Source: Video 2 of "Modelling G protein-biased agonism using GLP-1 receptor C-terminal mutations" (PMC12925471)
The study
The authors change three serine pairs, putative phosphorylation sites in the tail of the GLP-1 receptor (GLP-1R), to alanine, and test what this does to β-arrestin recruitment, receptor internalisation and signalling in cultured cells and pancreatic β-cell models.

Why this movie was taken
It is part of the work on where β-arrestin is found in the cell late in stimulation. Live HEK293-derived Flp-In cells stably express SNAP-tagged human GLP-1R: wild-type on the left (hGLP1R-WT), triple mutant on the right (hGLP1R-TM). The grey signal should be β-arrestin-2 tagged with the fluorescent protein mNeonGreen; the receptor itself is not evidently shown. Cells were treated with GLP-1 (probably 1 µM; the text names this treatment for the wild-type cells, and the mutant is presumably treated alike). Spinning-disc confocal imaging. The printed clock runs from 1800 to 1918 s, apparently counted from GLP-1 addition, with frames about 2 s apart (inferred from the clock). Scale bar 5 µm.

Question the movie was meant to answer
About 30 min after GLP-1, where in the cell is β-arrestin-2, how does its signal behave over time, and how do the two receptor forms compare?

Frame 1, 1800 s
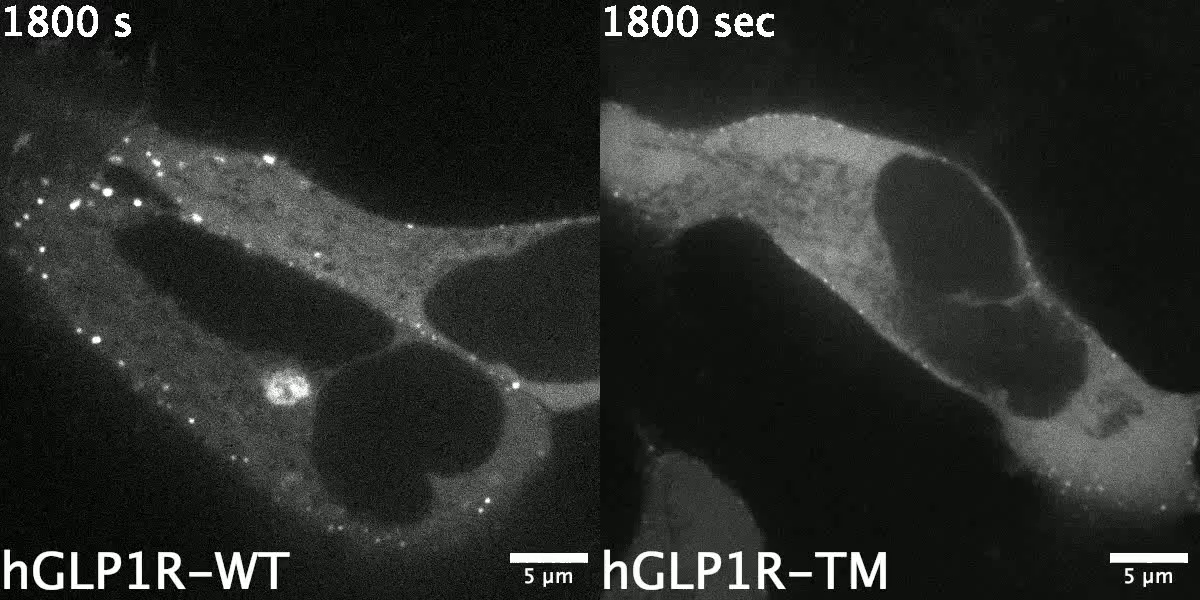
GLP-1R is a class B G-protein-coupled receptor. When GLP-1 binds, it drives Gs and cAMP production, and kinases such as GRKs phosphorylate serines in its tail. In GPCRs generally, β-arrestin then leaves the cytosol to dock on the phosphorylated tail and receptor core. There it limits G-protein coupling and can link receptors to clathrin and AP2, although how far GLP-1R internalisation needs arrestin is debated. The triple mutant lacks three serine pairs, so the movie asks whether activated receptors still hold β-arrestin-2 half an hour into stimulation.

In the wild-type cells, part of the β-arrestin-2 is now concentrated in bright puncta, mostly along the cell edges with a few deeper, over a diffuse cytosolic pool that is largely excluded from the nuclei. The edge puncta are probably receptor-arrestin clusters in clathrin-coated structures or just-formed endosomes. A bright, lumpy body roughly 2–3 µm across beside a nucleus could be clustered endosomes, though an arrestin aggregate or lysosome is possible.

In the mutant cells, β-arrestin-2 stays mostly diffuse, with only small, faint puncta at the membrane, consistent with weakened but not abolished recruitment. Their brighter cytosol may reflect higher arrestin expression, which could also mask weak puncta. Receptor is not shown, so its presence in any punctum is inferred.

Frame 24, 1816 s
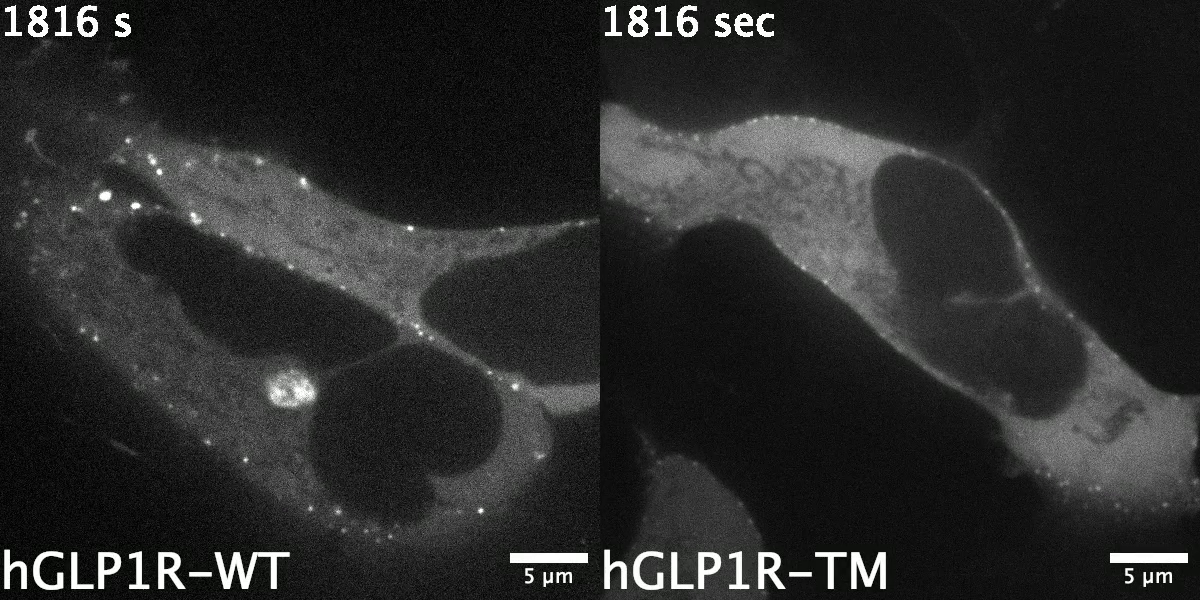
Β-arrestin-2 in the wild-type cells is in a mixture of short-lived and stable clusters. Two puncta on the outer edge of the cell with the bright perinuclear body are gone within about 4 and 10 s, whereas a bright one further along that edge holds until 1814 s and then roughly halves by 1816 s. None visibly travels inward. On the neighbouring cell's upper edge, a bright cluster fades to about half by 1814 s while a spot 2–3 µm away brightens. The large puncta near the cell junction and the perinuclear body persist. Fading in place over seconds would fit arrestin release or a clathrin-coated structure budding inward, with new clusters forming elsewhere. However, the nuclear outline also changes, so a slight focus shift could explain some losses and gains.

In the mutant cells, fine puncta line the upper membrane and lower edge in about the same number throughout, so the residual arrestin clustering is steady over this interval but small and peripheral. The dark threadlike gaps in their cytosol are probably mitochondria excluding arrestin.

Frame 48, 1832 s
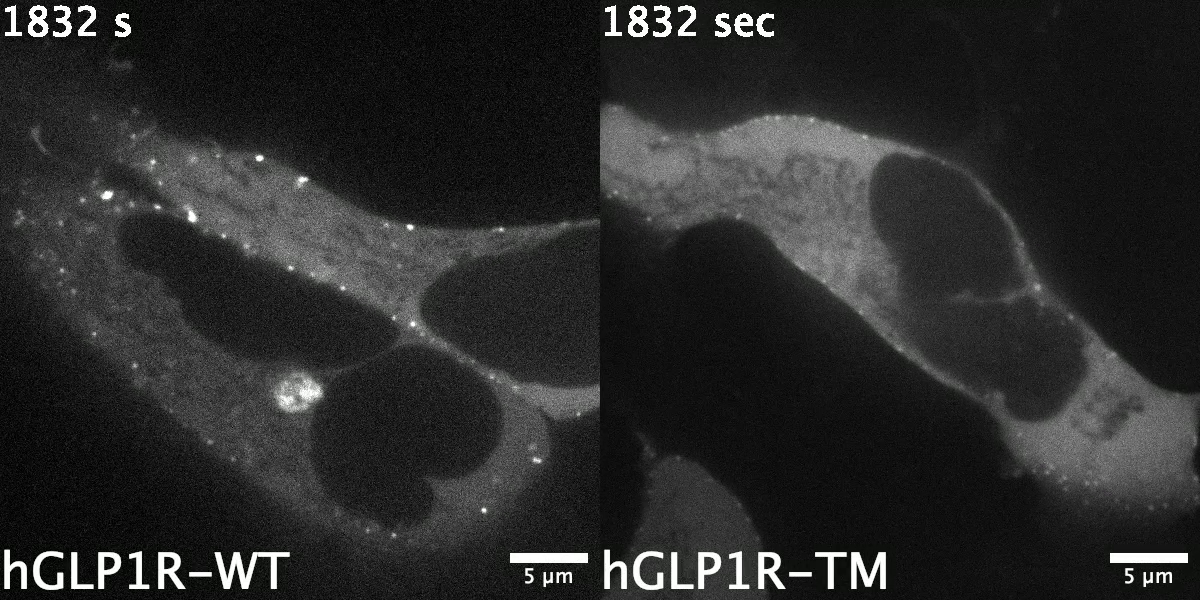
Β-arrestin-2 keeps redistributing among wild-type clusters, and even large ones can be lost. Near the tip of the upper cell, two neighbouring puncta come together by 1818 s, then a single smaller spot remains. One of the large puncta near the cell junction stays bright to about 1822 s and has lost more than half its signal by 1826 s, while the larger one beside it holds. Meanwhile, arrestin brightens again on the upper cell's outer edge, close to the cluster that had dimmed, and holds there from about 1820 s; a close group on the opposite edge condenses into one brighter spot. Gain and loss within the same cell suggest local arrestin exchange or vesicle movement and clustering, more than uniform loss, although the lower cell's outer edge dims and blurs, probably partly from focus drift.

The perinuclear body persists but its bright lumps rearrange and it shifts by about half a micrometre. That fits clustered vesicles better than a rigid aggregate, without proving they are endosomes.

The mutant cells still show only fine, peripheral puncta, with no comparable large clusters forming.

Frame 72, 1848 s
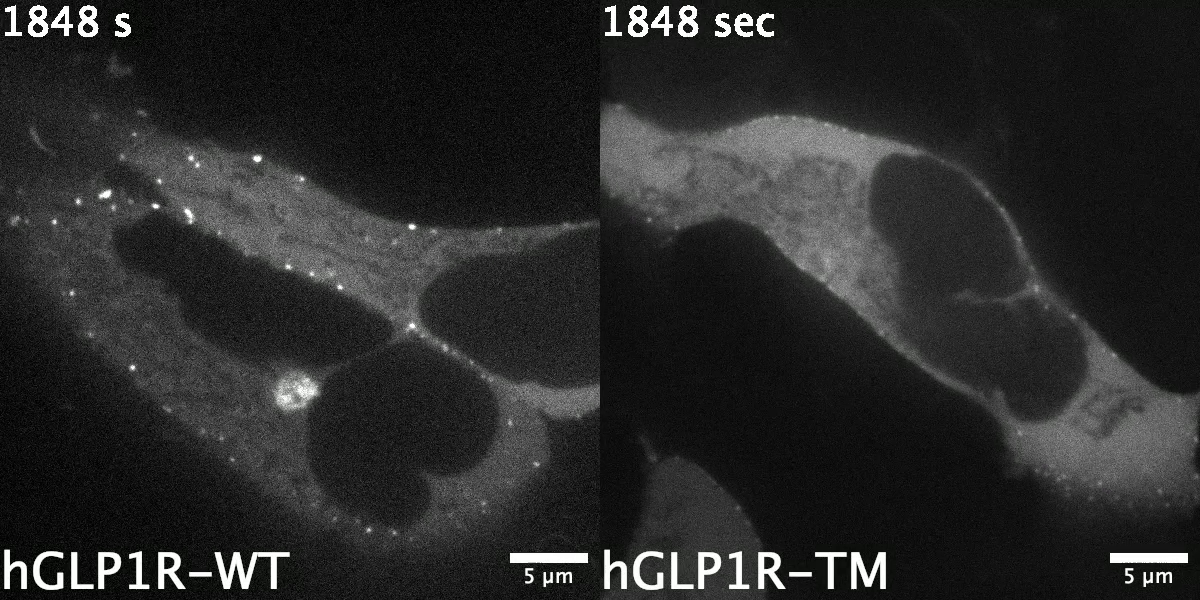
Β-arrestin-2 in the wild-type cells is now clearly in clusters with very different lifetimes, side by side on the same membrane. On the upper cell's outer edge, a spot flares at 1834–1836 s beside a persistent one and is gone by 1838 s, while its neighbour hardly changes. Another bright spot on that edge changes shape and dims by about 40% between 1844 and 1848 s, without disappearing. On the opposite edge, a new spot joins two existing ones by about 1840 s and stays. Such selective changes are hard to blame on focus alone, and probably reflect local arrestin exchange or vesicle movement.

A round, arrestin-excluding body, perhaps a vacuole, passes briefly through view near the new spot; no link is shown. The perinuclear body remains bright as its lumps keep rearranging, so it is a longer-lived arrestin store than most edge clusters.

The mutant cells still form only fine peripheral puncta, so the contrast between receptors holds.

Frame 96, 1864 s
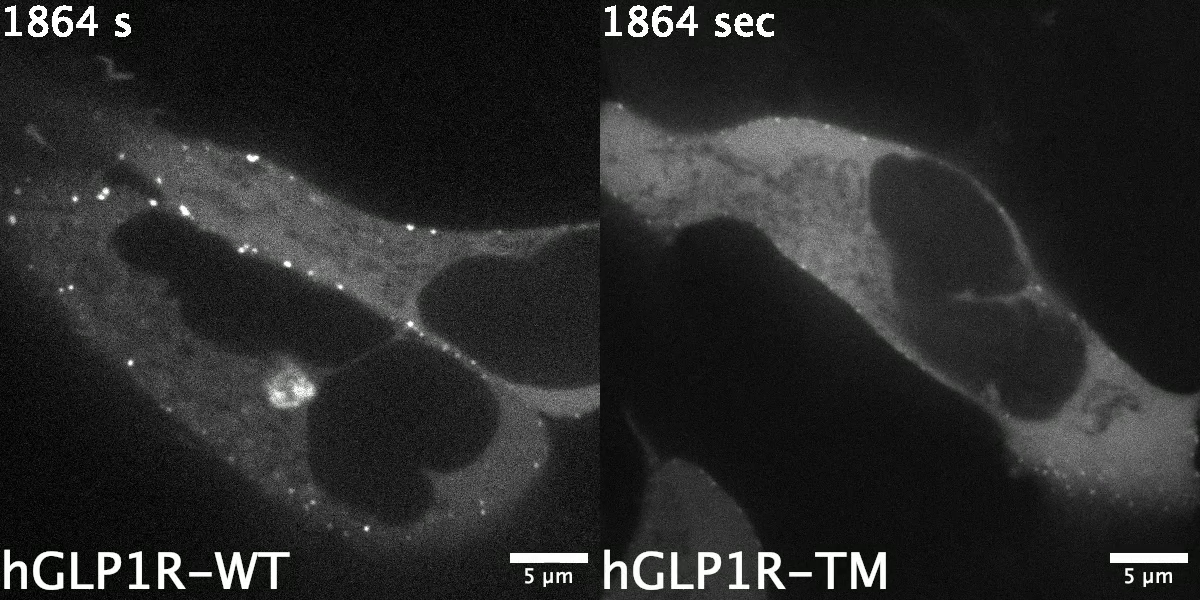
Β-arrestin-2 is still being gathered and lost at separate sites along the wild-type membrane, while other sites hold. On the upper cell's inner edge, the three spots all remain: the one nearest the tip grows steadily, so the small middle one, which changes little, looks fainter beside it. Closer to the tip on the same edge, a faint group becomes visible around 1856 s, then brightens sharply between 1860 and 1864 s into several separate puncta. That abrupt gain could be recruitment or preformed clusters moving into view, while the steady growth nearby probably reflects arrestin or vesicles accumulating at one site. On the outer edge, a weak spot strengthens beside a lasting one, while a spot nearer the tip is lost almost completely between 1852 and 1854 s. The spot where the cells meet persists throughout.

The perinuclear body still shows bright lumps around darker pockets, favouring packed vesicles over a solid aggregate.

In the mutant cells, β-arrestin-2 still forms only fine peripheral puncta.

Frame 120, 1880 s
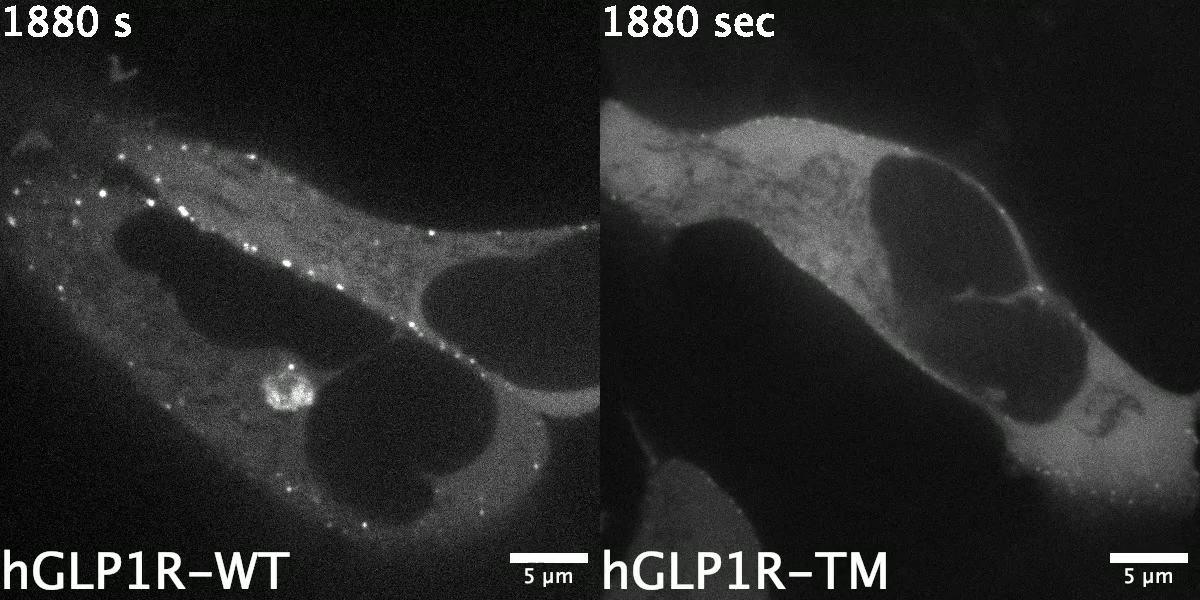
Β-arrestin-2 is leaving several wild-type membrane clusters at different speeds, while others beside them hold. The inner-edge group that brightened by 1864 s stays as two to four closely spaced puncta that shuffle from one frame to the next, so arrestin is retained there. On the upper cell's outer edge, a bright double cluster splits at about 1870 s, one spot remains by 1872 s and then weakens. Further along, one of two neighbouring puncta stays bright to 1876 s but is gone at 1878 s, with its partner still there. A spot on the lower cell's outer edge fades over about 10 s. The gradual losses fit arrestin unbinding piecemeal; the abrupt one more likely reflects a vesicle leaving the plane, though rapid release is possible.

The perinuclear body opens around a darker centre, and a compact bright punctum appears at its rim at 1878 s. It could be a vesicle docking, departing or simply entering focus; no path from the membrane is visible.

The mutant cells keep fine peripheral puncta and form no comparable large clusters, although fewer of these puncta are bright than at the start, possibly through loss of arrestin or a focus change.

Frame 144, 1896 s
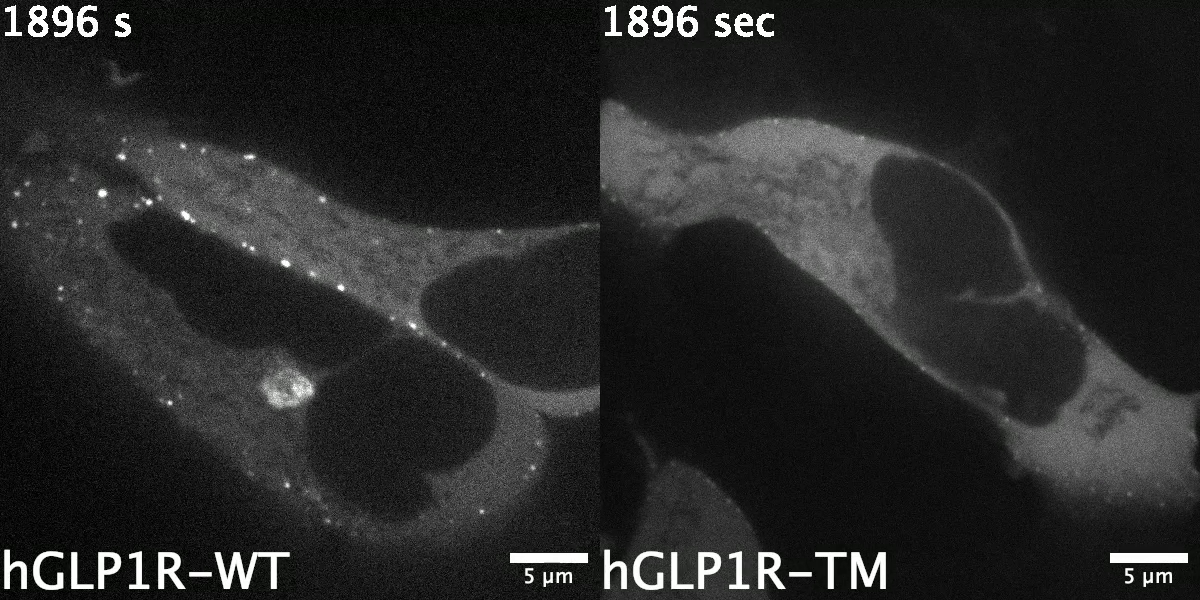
Β-arrestin-2 is building up again at one wild-type membrane site while it is lost at others. On the upper cell's outer edge, the cluster that had split and weakened is again two-lobed and slowly regains signal, by roughly a third between 1880 and 1896 s. This fits reuse of a receptor-rich or clathrin-rich site, with arrestin rebinding, although a second vesicle arriving there would look the same. A new spot appears on that edge by 1886 s and stays, whereas the bright one further along holds to 1888 s and is lost by 1894 s. On the inner edge, the three spots all hold. The row where the cells meet weakens by about 30% from 1888 s, so the balance still differs from place to place.

The compact punctum at the perinuclear body's rim dims from 1884 s and is gone by 1890 s, without visibly moving away. It was therefore a brief visitor; release of arrestin, merging with the body or leaving the plane are all possible. The body itself remains bright.

The mutant cells still show only fine, peripheral puncta.

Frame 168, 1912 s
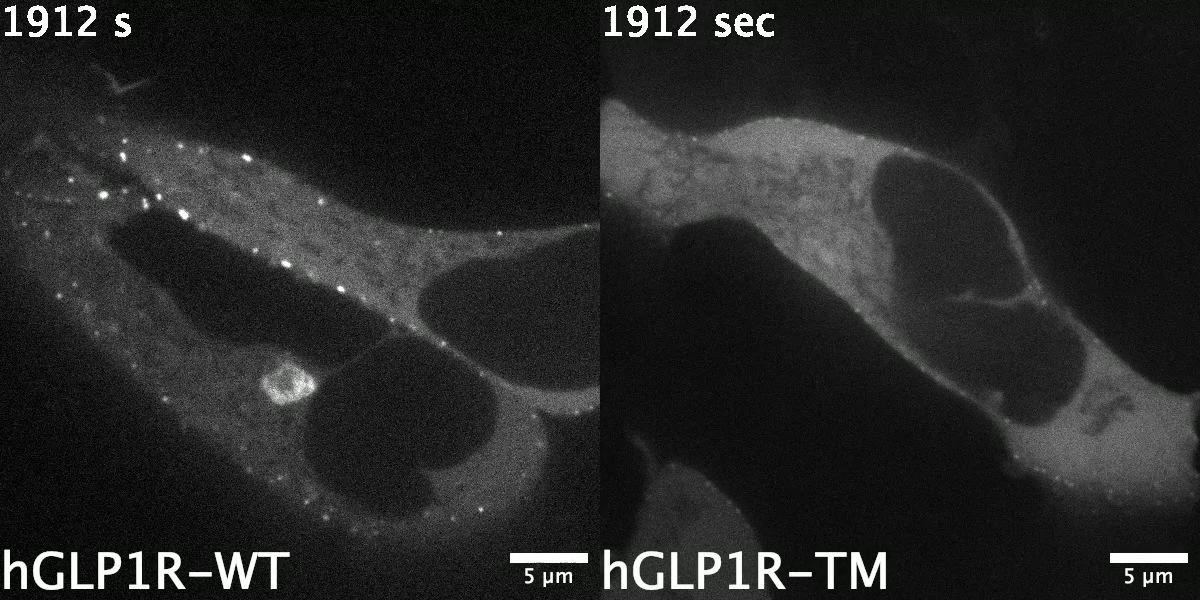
Β-arrestin-2 now shows movement between wild-type clusters as well as fading in place. A small punctum appears about 1 µm to the cytosolic side of the large cluster on the upper cell's inner edge at 1904 s, is closer at 1906 s, and has joined it by 1908 s. This fits an arrestin-bearing vesicle moving to and docking with a preexisting group, so that cluster may include endosomes. Fusion is not resolved.

Along the same edge, the middle of the three spots, present since about 1840 s, dims progressively and is a faint smear by about 1910 s. A nearby pair is reduced to one spot, and the bright spot where the cells meet weakens sharply at 1900 s as the row beside it keeps fading. Two bright neighbours hold, which argues for local arrestin loss or vesicle departure. On the outer edge, the recovering cluster brightens further until about 1906 s. At the lower cell's tip, individual puncta come and go around one large lasting cluster without an overall loss, while thin membrane-like outlines appear, so focus or cell shape may contribute there.

The perinuclear body looks more ring-like around a darker centre. The mutant cells still show only fine peripheral puncta.

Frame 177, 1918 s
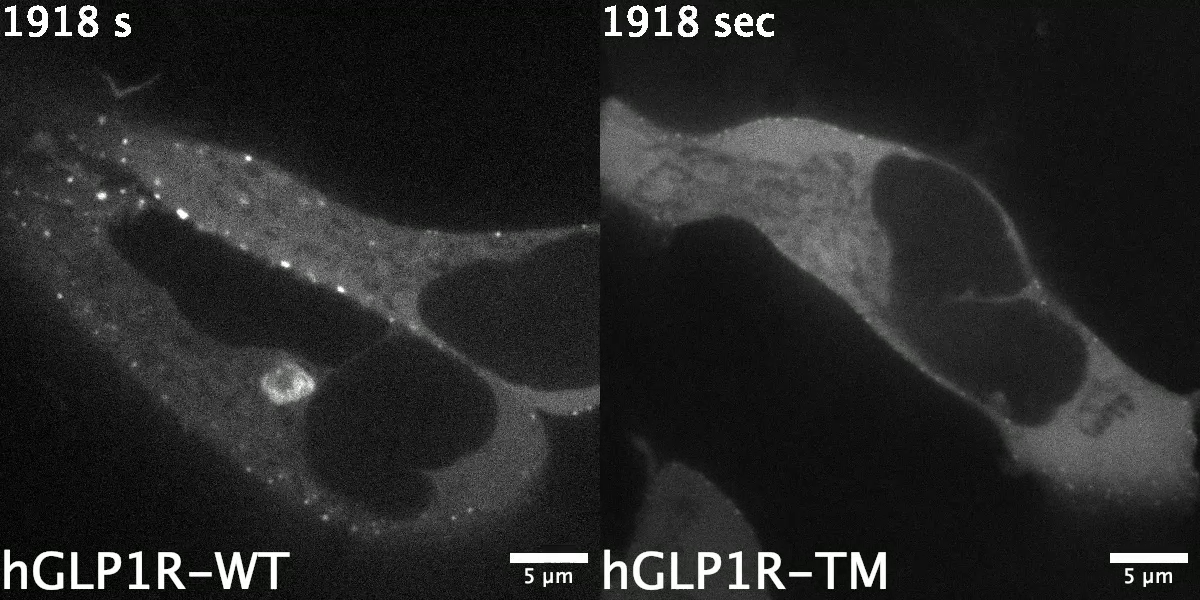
Β-arrestin-2 is still clustered in the wild-type cells at the end of the recording, with three large inner-edge clusters, the large cluster at the lower cell's tip and the ring-like perinuclear body outlasting their neighbours. The row where the cells meet has by now lost most of its signal. On the upper cell's outer edge, one cluster resolves into a close pair at 1914 s, then one member fades and a single spot remains by 1918 s, as if an arrestin-bearing vesicle separated and left, or one part lost its arrestin.

The small spot between two large inner-edge clusters and a bright punctum near the upper cell's tip both drop sharply between 1914 and 1916 s. Faint deeper puncta appear at about the same time and the nuclear outline changes, so a focus shift may explain much of this.

In the mutant cells, loop-shaped organelle outlines, probably mitochondria, sharpen, but β-arrestin-2 remains largely diffuse with fine peripheral puncta. This fits the serine pairs helping to sustain arrestin clustering, though receptor and expression levels remain unseen.

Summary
GLP-1 activates GLP-1R, and in GPCRs generally kinases then phosphorylate the receptor tail, creating docking sites that draw β-arrestin out of the cytosol. About half an hour into stimulation, wild-type cells hold β-arrestin-2 in bright peripheral puncta, a few deeper ones and a perinuclear body, over a diffuse pool largely excluded from nuclei. These clusters turn over unevenly. A large punctum near the cell junction fades between 1822 and 1826 s, an inner-edge group brightens at 1860–1864 s and lasts in part to 1914 s, and another inner-edge spot forms by 1840 s and fades by about 1910 s. An outer-edge cluster loses more than half its signal between 1866 and 1876 s and partly regains it by 1906 s. A small punctum joins an inner-edge cluster at 1904–1908 s. The perinuclear body, one inner-edge cluster and one at the lower cell's tip last the whole recording. Arrestin exchange and vesicle movement probably both contribute, with some focus change. In the mutant cells, β-arrestin-2 stays mostly diffuse with fine peripheral puncta, fewer of them bright by the end, consistent with the serine pairs stabilising arrestin–receptor complexes.

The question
The movie answers this partly. Wild-type cells keep β-arrestin-2 in peripheral clusters, probably clathrin-coated structures or endosomes, and in one perinuclear body, alongside a cytosolic pool; 1800, 1864 and 1918 s show this. The overall number of bright clusters hardly changes, but individual ones appear, fade and sometimes recover over seconds to tens of seconds, while others last throughout. Mutant cells show only small, faint peripheral puncta in the same period, so late clustering is weaker but not abolished. The study's companion recording of other cells supports a GLP-1 response: arrestin is diffuse beforehand, then gathers in many membrane puncta in wild-type cells within about 90 s, but only in faint ones in the mutant. Few cells, unseen receptor, no pre-stimulation frames of these cells and the mutant cells' brighter cytosol limit the comparison. Compartment identity and internalisation remain unresolved.

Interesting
First, one wild-type cell keeps a lumpy, later ring-like perinuclear body whose bright parts rearrange. It could be clustered endosomes holding arrestin with receptor, or a lysosome or aggregate. I am moderately confident it is vesicular, but doubt that it must depend on GLP-1: in the companion recording, two mutant cells carry a bright perinuclear body before GLP-1 is added, though it may be a different structure. Label SNAP–GLP-1R with Rab5, Rab11 or LAMP1 markers, and follow the same cells from before stimulation.

Second, an outer-edge site loses most of its arrestin and slowly regains much of it between 1866 and 1906 s. This could mean arrestin rebinding at a lasting receptor- or clathrin-rich site; vesicles leaving and arriving are equally possible, so confidence is low. Three-colour TIRF of receptor, clathrin and arrestin, plus photobleaching of single clusters, would separate these.

Third, mutant cells retain rows of fine peripheral puncta. Remaining phosphorylation sites or receptor-core contacts may support weak, brief binding, or these may be receptor-independent coated pits, although similar faint puncta become visible only after GLP-1 in the companion recording. Confidence is moderate that the puncta are real, low on their cause. Other work found that GRK inhibition reduces GLP-1-driven β-arrestin recruitment (PMC8160450), so test receptor-free cells, GRK inhibition and fuller tail mutants at matched arrestin expression.

